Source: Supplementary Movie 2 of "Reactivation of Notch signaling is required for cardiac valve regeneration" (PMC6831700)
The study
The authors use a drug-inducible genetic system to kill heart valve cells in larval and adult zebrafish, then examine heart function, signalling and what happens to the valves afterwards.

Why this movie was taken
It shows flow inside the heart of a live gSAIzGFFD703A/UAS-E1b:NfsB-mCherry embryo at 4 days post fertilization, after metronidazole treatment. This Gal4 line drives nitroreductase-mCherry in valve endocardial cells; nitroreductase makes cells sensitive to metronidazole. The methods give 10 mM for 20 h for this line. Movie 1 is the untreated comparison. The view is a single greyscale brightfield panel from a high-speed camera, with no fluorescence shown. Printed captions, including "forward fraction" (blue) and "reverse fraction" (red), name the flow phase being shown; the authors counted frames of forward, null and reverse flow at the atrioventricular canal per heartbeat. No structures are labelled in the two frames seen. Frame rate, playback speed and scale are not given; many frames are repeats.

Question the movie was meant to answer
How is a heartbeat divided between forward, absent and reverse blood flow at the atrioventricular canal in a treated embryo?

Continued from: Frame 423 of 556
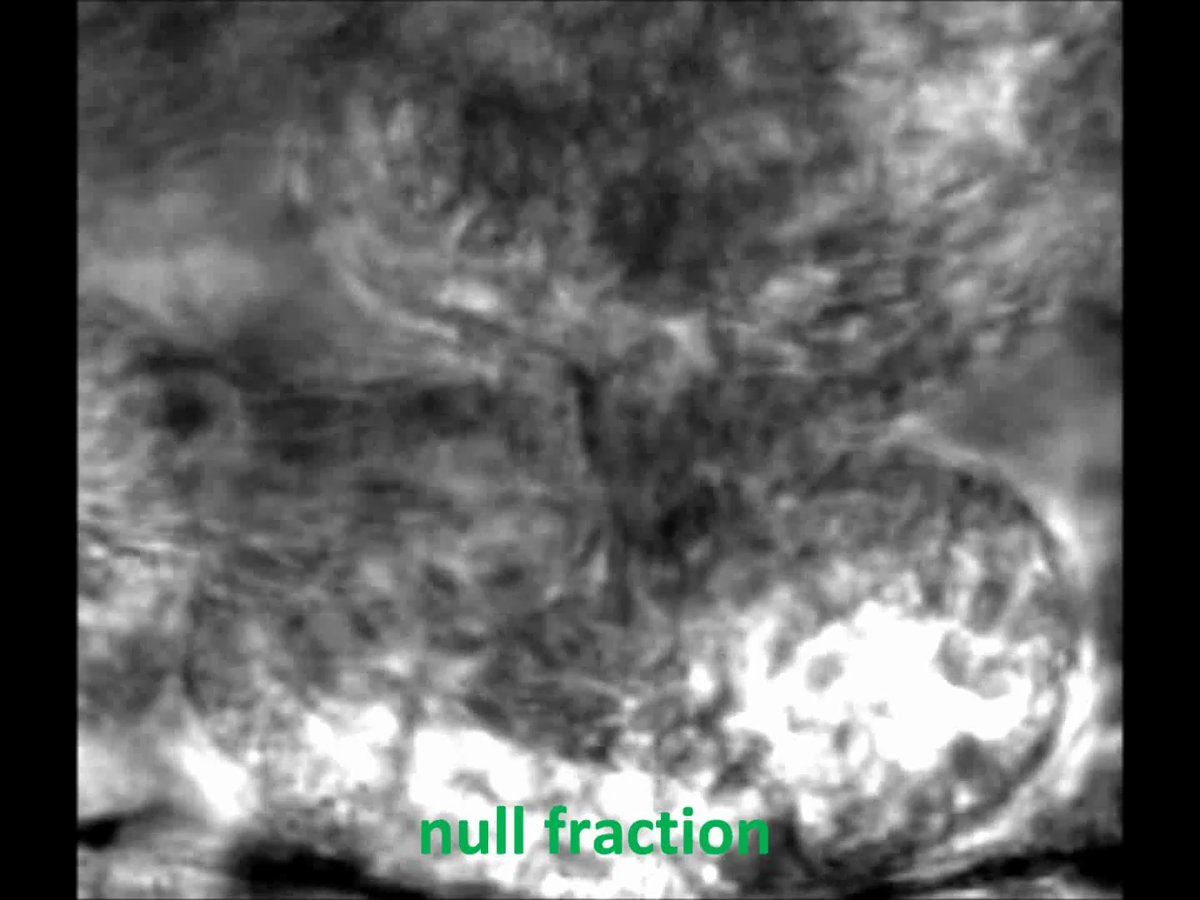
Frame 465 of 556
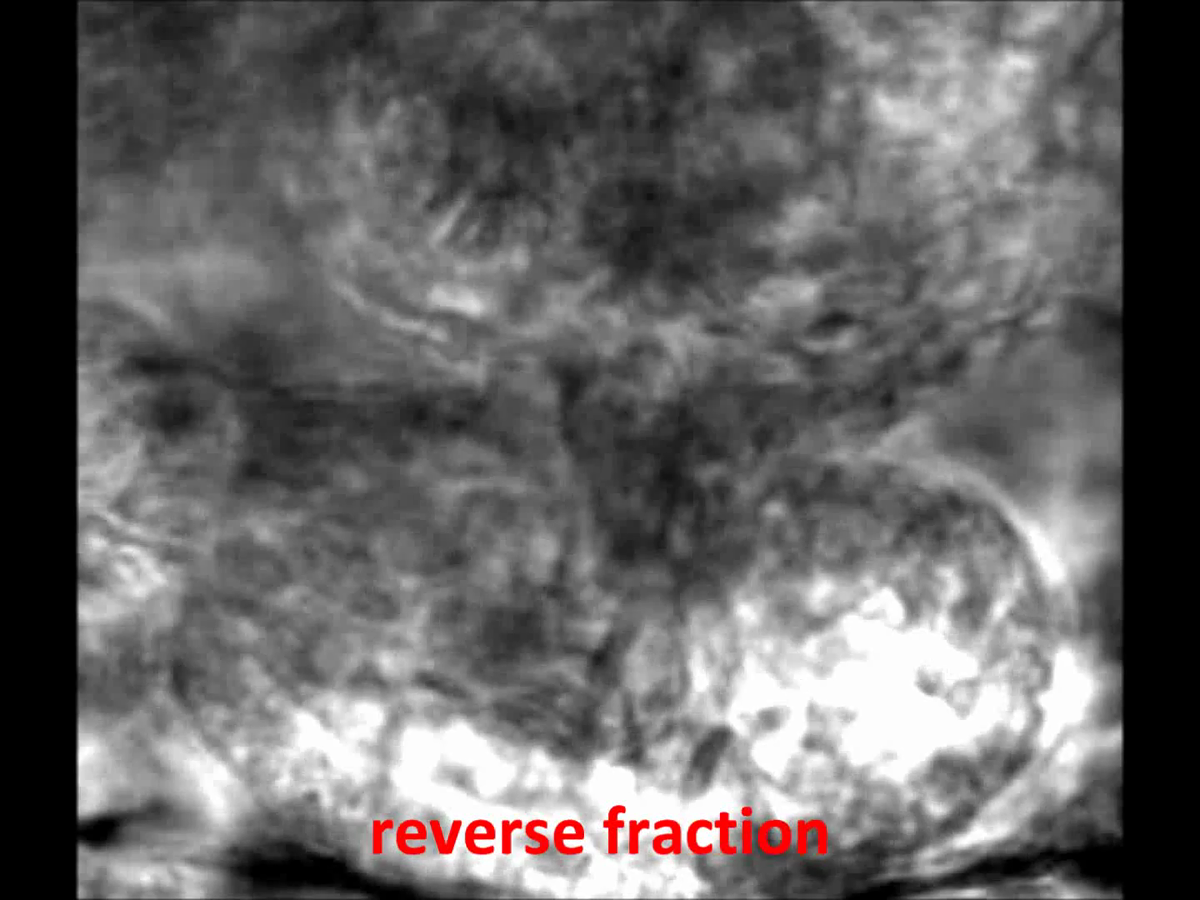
Ejection is ending, and the authors score a second backflow that I cannot see as a stream. Blood in the ventricle slows several-fold toward the outflow end and is almost still at the end of the interval. The rounded end wall and the shoulder stop moving inward at about the time the score changes from null to reverse, at frame 443, so the ventricle is probably near its smallest size.

Just before the change, two dark limbs converge into a V pointing into the ventricle. Around the switch, the V loses its sharp tip and becomes a broad, blunt dark column. Remaining canal or valve tissue may have met and then parted, though blood cells crowding into the inlet, or a focus change, could look alike.

Blood around the canal hardly moves, and nothing like the fast streaks of the first reverse phase crosses it. A slow seep, or flow outside the focal plane, remains possible. The reverse direction therefore rests on the authors' score.

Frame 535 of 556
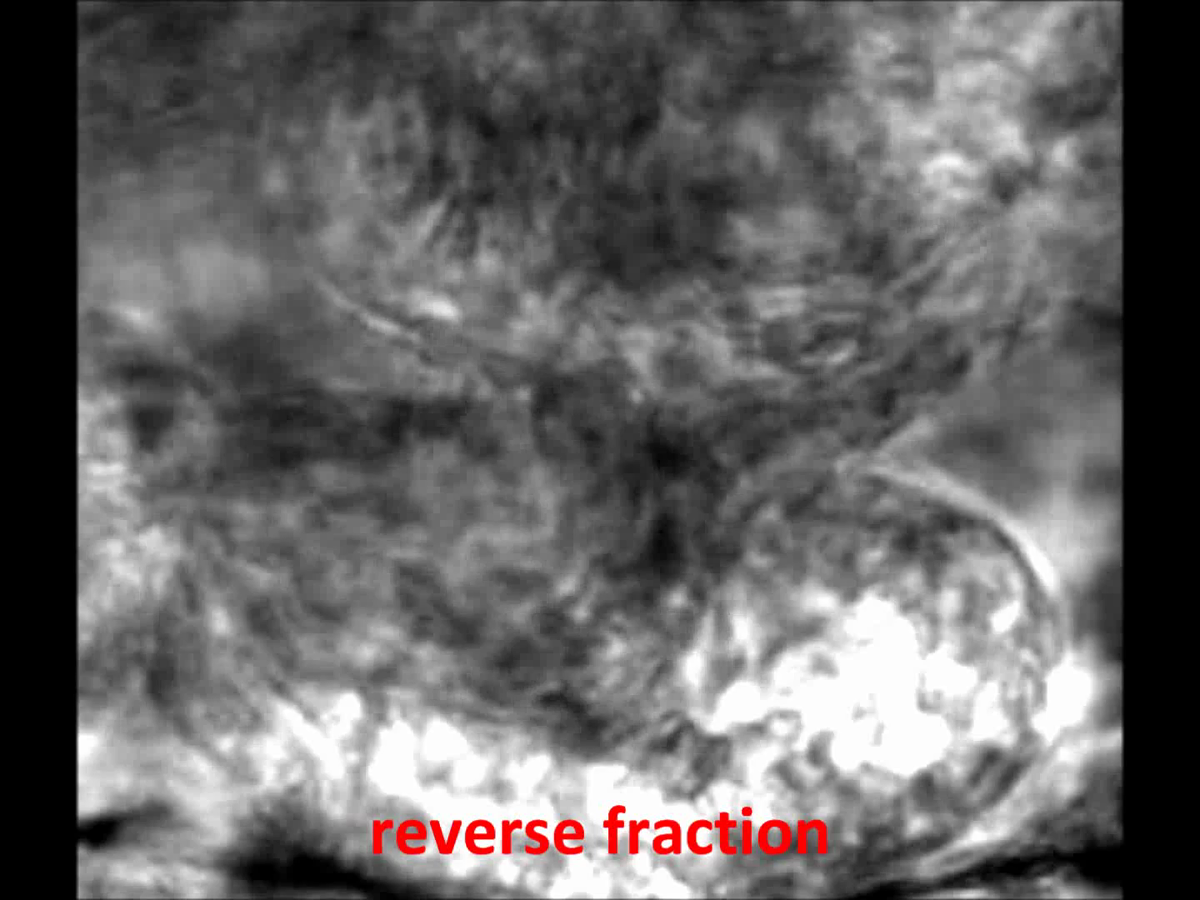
The heart is almost at rest between beats, and blood near the canal barely moves although the score stays reverse. Any movement toward the atrium is more than ten times slower than in the first reverse phase, slight and not the same on both sides of the canal, so a leak here is doubtful from this view. The shoulder flattens and the rounded end wall holds its place, so the ventricle is neither clearly squeezing nor yet springing outward.

From about frame 475, blood in the ventricle drifts slowly back from the outflow end toward the rounded end, while the flicker at the outflow dies away. The ventricle may be starting to relax, or a little blood may be returning before the outflow closes.

Beneath the canal, the blunt dark column breaks into streaks and then shifting patches. Its changing form favours crowded blood cells over a fixed leaflet, weakening my suggestion that its V shape was tissue meeting and parting. In the atrium, blood drifts gently sideways across the chamber and oblique streaks become more distinct along one side. Venous filling explains them better than a leak, because they do not move away from the canal.

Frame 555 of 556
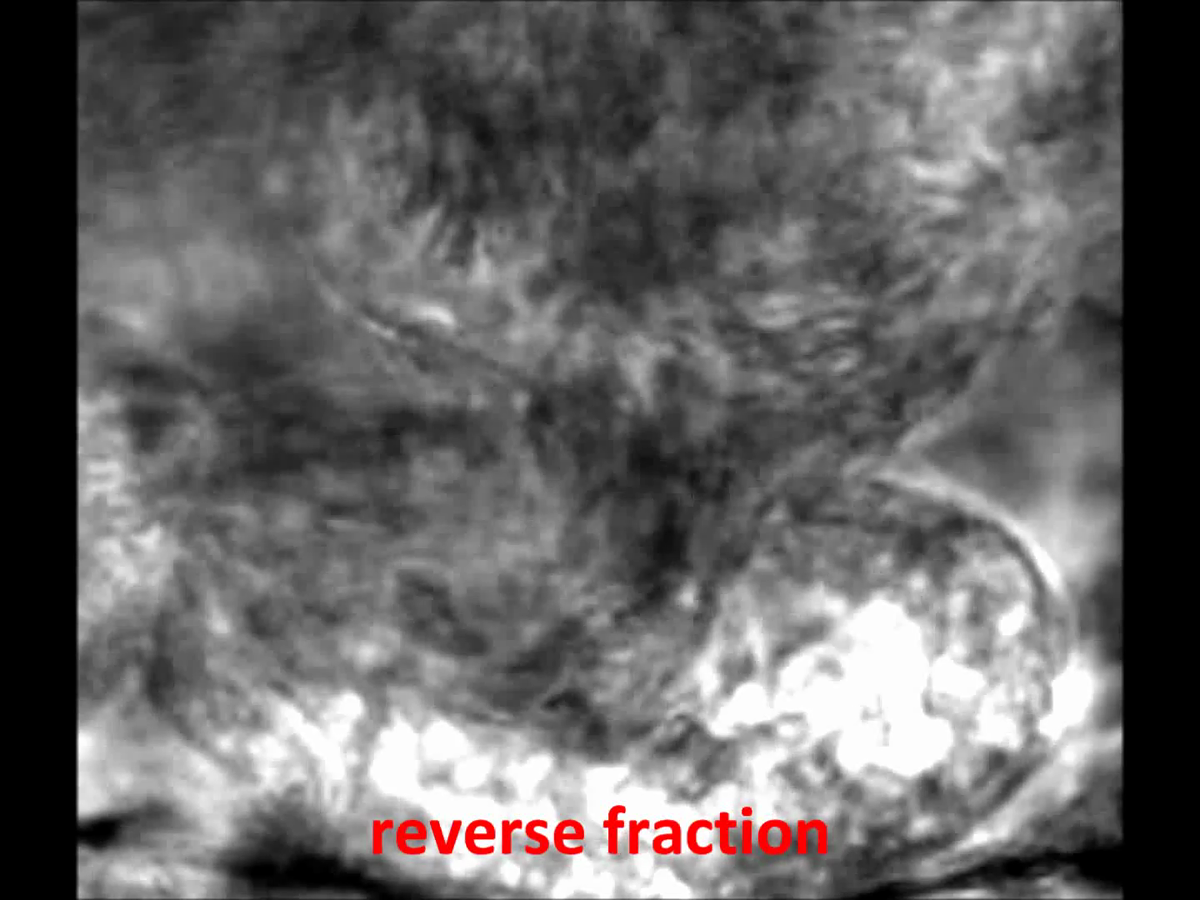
The next filling is probably starting, although the authors still score backflow. Atrial blood and the canal begin to move toward the ventricle, faintly at first and more clearly in the last images, in the direction opposite to a leak. Part of this is tissue moving as a whole, so how much blood crosses is uncertain. The rounded end wall and its notch with the atrium edge slightly outward, which fits a relaxing ventricle; the filling atrium could also push the notch.

In the atrium, the oblique streaks blur and the curved texture beside the canal breaks into short strokes, as expected when resting blood starts to move. The dark patch beneath the canal persists without visible tissue closure.

The scored sequence ends as forward, reverse, null, reverse, with the heart back near its starting shape. The first reversal was a clear stream from ventricle to atrium; the second was not. Loss of valve endocardial cells could explain a canal that closes late, but brightfield cannot show that loss.

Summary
In the larval heart, the atrium fills the ventricle through the atrioventricular canal, and endocardial valve tissue should block return when the ventricle contracts. Times are movie frames, since frame rate is unknown; each camera image is repeated three or four times. The last frame nearly matches the first in heart shape, so the movie probably spans one beat.

Blood first moved slowly from atrium to ventricle while the atrial wall was still (to about frame 85), probably early filling by ventricular relaxation. The atrium then squeezed, and inflow was fastest at frames 107–123. Flow stopped near frame 178 and reversed from about 182, as the atrium finished shortening and the ventricle started to contract. This leak ran strongly before any movement at the outflow end, then weakened as ejection began at about frame 245, and faded by about 279. The ventricle then ejected steadily with no stream across the canal, slowed from about frame 418 and was nearly still by 465. Little moved at the canal until about frame 540, when motion toward the ventricle resumed.

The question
The authors' captions divide the beat into forward (frames 1–188, 34%), reverse (189–284, 17%), null (285–442, 28%) and reverse again (443–556, 21%), so 38% reverse in all. Counting distinct images instead of frames gives the same shares. In their untreated embryo the captions give 32% forward, 6% reverse and 62% null, with one reverse phase. Movement of the blood supports the forward, first reverse and null scores here. It does not support the second reverse phase: blood near the canal was more than ten times slower than in the first, with no clear stream toward the atrium, and it turned forward before the end. A slow leak or one out of the focal plane is possible. Even without that phase, reverse flow lasts nearly three times as large a share as in the untreated embryo. One embryo of each kind cannot attribute this to valve-cell loss. Drug-only controls are also needed, because prolonged exposure to 10 mM metronidazole is itself harmful to zebrafish [PMC10417516].

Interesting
First, backflow and ejection overlap. The leak begins when the outflow end is still quiet, and for about 30 frames blood leaves both ways before the canal stops leaking. The untreated embryo also reverses, but briefly. Treatment may therefore delay closure rather than abolish it. I am confident of the order, not of the cause. Track blood cells at both ends of the ventricle over several beats in treated, drug-only and untreated siblings.

Second, the second reverse phase falls when the ventricle is near its smallest and ventricular blood drifts from the outflow end toward the rounded end. The score may reflect slow seepage I cannot resolve, or resting blood that could equally be called null. Blind rescoring beside measured canal velocity, in several focal planes, would test this.

Third, the junction moves toward the atrium during filling and back as the ventricle contracts, carrying a dark seam at the canal edge that can be followed from about frame 208 to 440. The movement is clear, but whether it helps filling, and whether the seam is surviving valve tissue, are guesses. Image labelled myocardium and endocardium in three dimensions, and compare junction movement with filling volume, including when atrial contraction is blocked.

